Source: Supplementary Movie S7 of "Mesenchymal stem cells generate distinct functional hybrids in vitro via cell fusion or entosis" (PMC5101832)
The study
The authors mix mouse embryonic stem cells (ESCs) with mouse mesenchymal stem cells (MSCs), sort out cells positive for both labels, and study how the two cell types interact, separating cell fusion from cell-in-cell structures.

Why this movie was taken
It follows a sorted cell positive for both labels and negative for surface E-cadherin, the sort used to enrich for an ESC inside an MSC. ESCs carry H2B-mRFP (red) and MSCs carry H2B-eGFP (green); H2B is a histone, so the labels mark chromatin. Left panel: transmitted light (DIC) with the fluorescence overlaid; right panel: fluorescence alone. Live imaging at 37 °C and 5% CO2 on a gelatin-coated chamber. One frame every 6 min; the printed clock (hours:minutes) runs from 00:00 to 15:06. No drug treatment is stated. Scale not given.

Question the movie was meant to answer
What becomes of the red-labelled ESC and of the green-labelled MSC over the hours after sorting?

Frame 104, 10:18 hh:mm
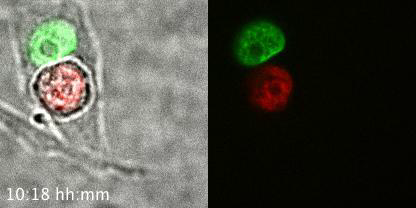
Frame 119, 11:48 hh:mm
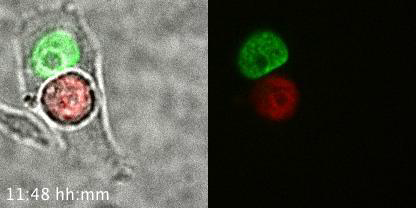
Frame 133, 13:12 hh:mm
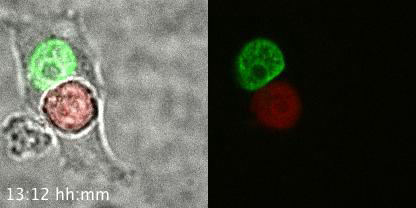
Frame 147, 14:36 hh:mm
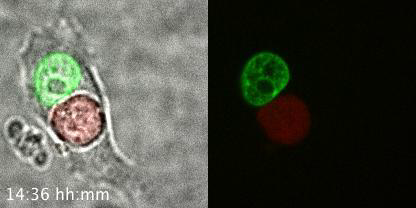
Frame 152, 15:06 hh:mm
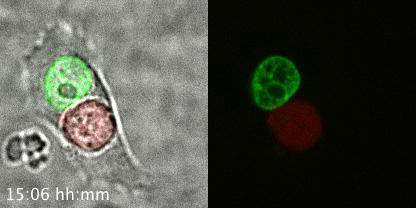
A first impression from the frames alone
H2B-mRFP leaves its nuclear pattern and fills the intact-looking ESC without fragmenting. Frames: the label changes from a nucleus with one dark hole (11:48) to an even field reaching the ESC rim (hole gone by about 13:42), while the ESC stays round and sharp-edged and no label enters the MSC nucleus. Known: nucleosomal H2B is held tightly on DNA, so envelope rupture alone should not produce an even whole-cell fill. Inference: either chromatin itself decondensed and swelled through the cell, somewhat like a NETosis intermediate, or histone or mRFP was freed by nucleases, proteases or low pH inside a host vacuole. The result resembles slow karyolysis inside a host more than apoptosis or visible digestion.

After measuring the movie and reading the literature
Dying swallowed cell's nuclear label slowly evens out
In one filmed stem cell dying inside another cell, the red histone tag that marks its nucleus loses its pattern over about three hours and becomes nearly even out towards the dead cell's edge, while the cell stays round and the host's nucleus stays free of it.

A mouse embryonic stem cell (ESC) sits inside a mesenchymal stem cell (MSC), its chromatin marked by H2B-mRFP. The authors state that the movie shows an internalised ESC dying. There is no DNA dye, z-stack or pH marker, so the cause of what follows is untested, and it is seen in one cell.

The pattern is real. From about 08:00 the ESC contracts and its rim becomes refractile (radius 30 to 27 px, frames 85-110), and red texture falls. From frame 118 the red area grows from 1389 to 2052 px while its mean drops from 76 to 48. The dark hole is nearly gone by frame 139, and a dim crescent on one side rises from under half to about nine tenths of the other side. The body outline keeps its size; its share above half-maximum red goes from 0.38 to 0.80. No red enters the host nucleus. The onset is earlier than first written, and the spread is modest because the nucleus already filled much of the ESC.

Several measurements pull the other way. Focus changed: the host nucleus sharpened while the red edge had broadened from 2.8 to 6 px by frame 110. At the lower right, red ends no further out than at frame 85. Signal in the whole body fell about 25% from frame 120 to 150. An off-plane nucleus is thus less likely but not excluded.

None of five other movies repeats the event. S4 and S8 keep patterned inner nuclei. In S3 one of two inner ESCs collapses to a bright clump. S5 begins with compact even red bodies already shedding puncta, a plausible later stage, but partly saturated. In S9, a dying heterokaryon with no host, nuclear H2B loses texture and leaks; the cytoplasm-to-nucleus ratio of H2B-eGFP goes from 0.08 to 0.27 in frames 154-159, though it read 0.22 during earlier rounding. So histone escape need not require a host vacuole.

The best reading is karyolysis of a dead inner cell, with the tag becoming mobile inside the corpse. Host digestion and the corpse's own nucleases cannot be told apart. NETosis-like swelling has no positive support.

The paper reports the death, not the redistribution, in what I read. Dispersal of tagged H2B through an engulfed corpse is an established readout in worm polar bodies; what remains new is a slow course in one mouse cell. A DNA dye, a z-stack and a V-ATPase inhibitor would separate the readings.

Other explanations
1. Focal shift or compact nucleus out of plane, about 18%. For: no z-stack; host nucleus sharpens while the red edge is three times as wide. Against: the edge width is already about 6 px by frame 110 and does not grow while the pattern flattens; hole loss, crescent rise and near-stable mask sum occur after that; DIC grain persists.
2. Chromatin itself swelling through the cell, NETosis-like, about 5%. For: would also look even. Against: no DNA dye, nuclear shrinkage and cell contraction come first, no positive evidence.
3. Classical apoptosis with fragments, about 5%. Against: no fragments; the compacting ESC in S3 (area about 1800 to 830 px, frames 99-113) shows compaction is detectable here.
4. Bleaching or display scaling alone, about 2%: dims both channels (seen) but cannot remove the hole, raise left/right ratio or widen the area.
Within the leading reading, host-driven digestion and host-independent post-mortem necrosis cannot be separated (roughly even). S9, 1 of 1 heterokaryon without a host, favours the second being possible: H2B-eGFP nucleus 83.5 to 43.3, cytoplasm 7.3 to 12.7, ratio 0.08 to 0.27 in frames 154-159. Caveats: the same measure gave 0.22-0.23 at frames 121-124, when the cell was rounding and the segmentation covered a larger, dimmer area, and the red rise is small (3.6 to 5.4).

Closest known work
Nearest: PMC11581207 (opened at passages): in C. elegans, mCh::H2B in an engulfed non-apoptotic polar body disperses to fill the phagolysosome after the corpse membrane breaks, 10±3 min after internalisation; used as the standard readout. Same: histone tag leaves chromatin and fills the engulfed body. Differs: worm, minutes not hours, condensed chromosomes, membrane marker. Left as new: only the slow (about 3 h) course in one mouse ESC in an MSC.
PMC7822940 (opened at passages; abstract): entotic vacuole pH drops sharply and is tied to inner-cell death; the passages found do not treat H2B redistribution.
PMC10418304 (opened at passages): preserved nucleus, nucleoli and heterochromatin are proposed criteria of surviving entotic cells; fixed tissue, no live histone.
PMC5101832 (source, opened). The original papers on LC3/lysosomal entotic death and vacuole fission were sought but not found or not in the open collection, so mammalian precedent with H2B reporters is not excluded.

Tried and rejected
Rejected: body swelling (DIC radius constant); leak into the host nucleus (the faint mesh in amplified red views follows the green signal and looks like compression noise); saturation and repeated frames. Weakened but not rejected: local focal shift. The premise that envelope rupture should not give a whole-cell fill is weakened by S9. NETosis-like swelling has no positive evidence. S5 even bodies are partly saturated, weak support. S1, S2, S6, S10 and S11 were not opened (limit of five).

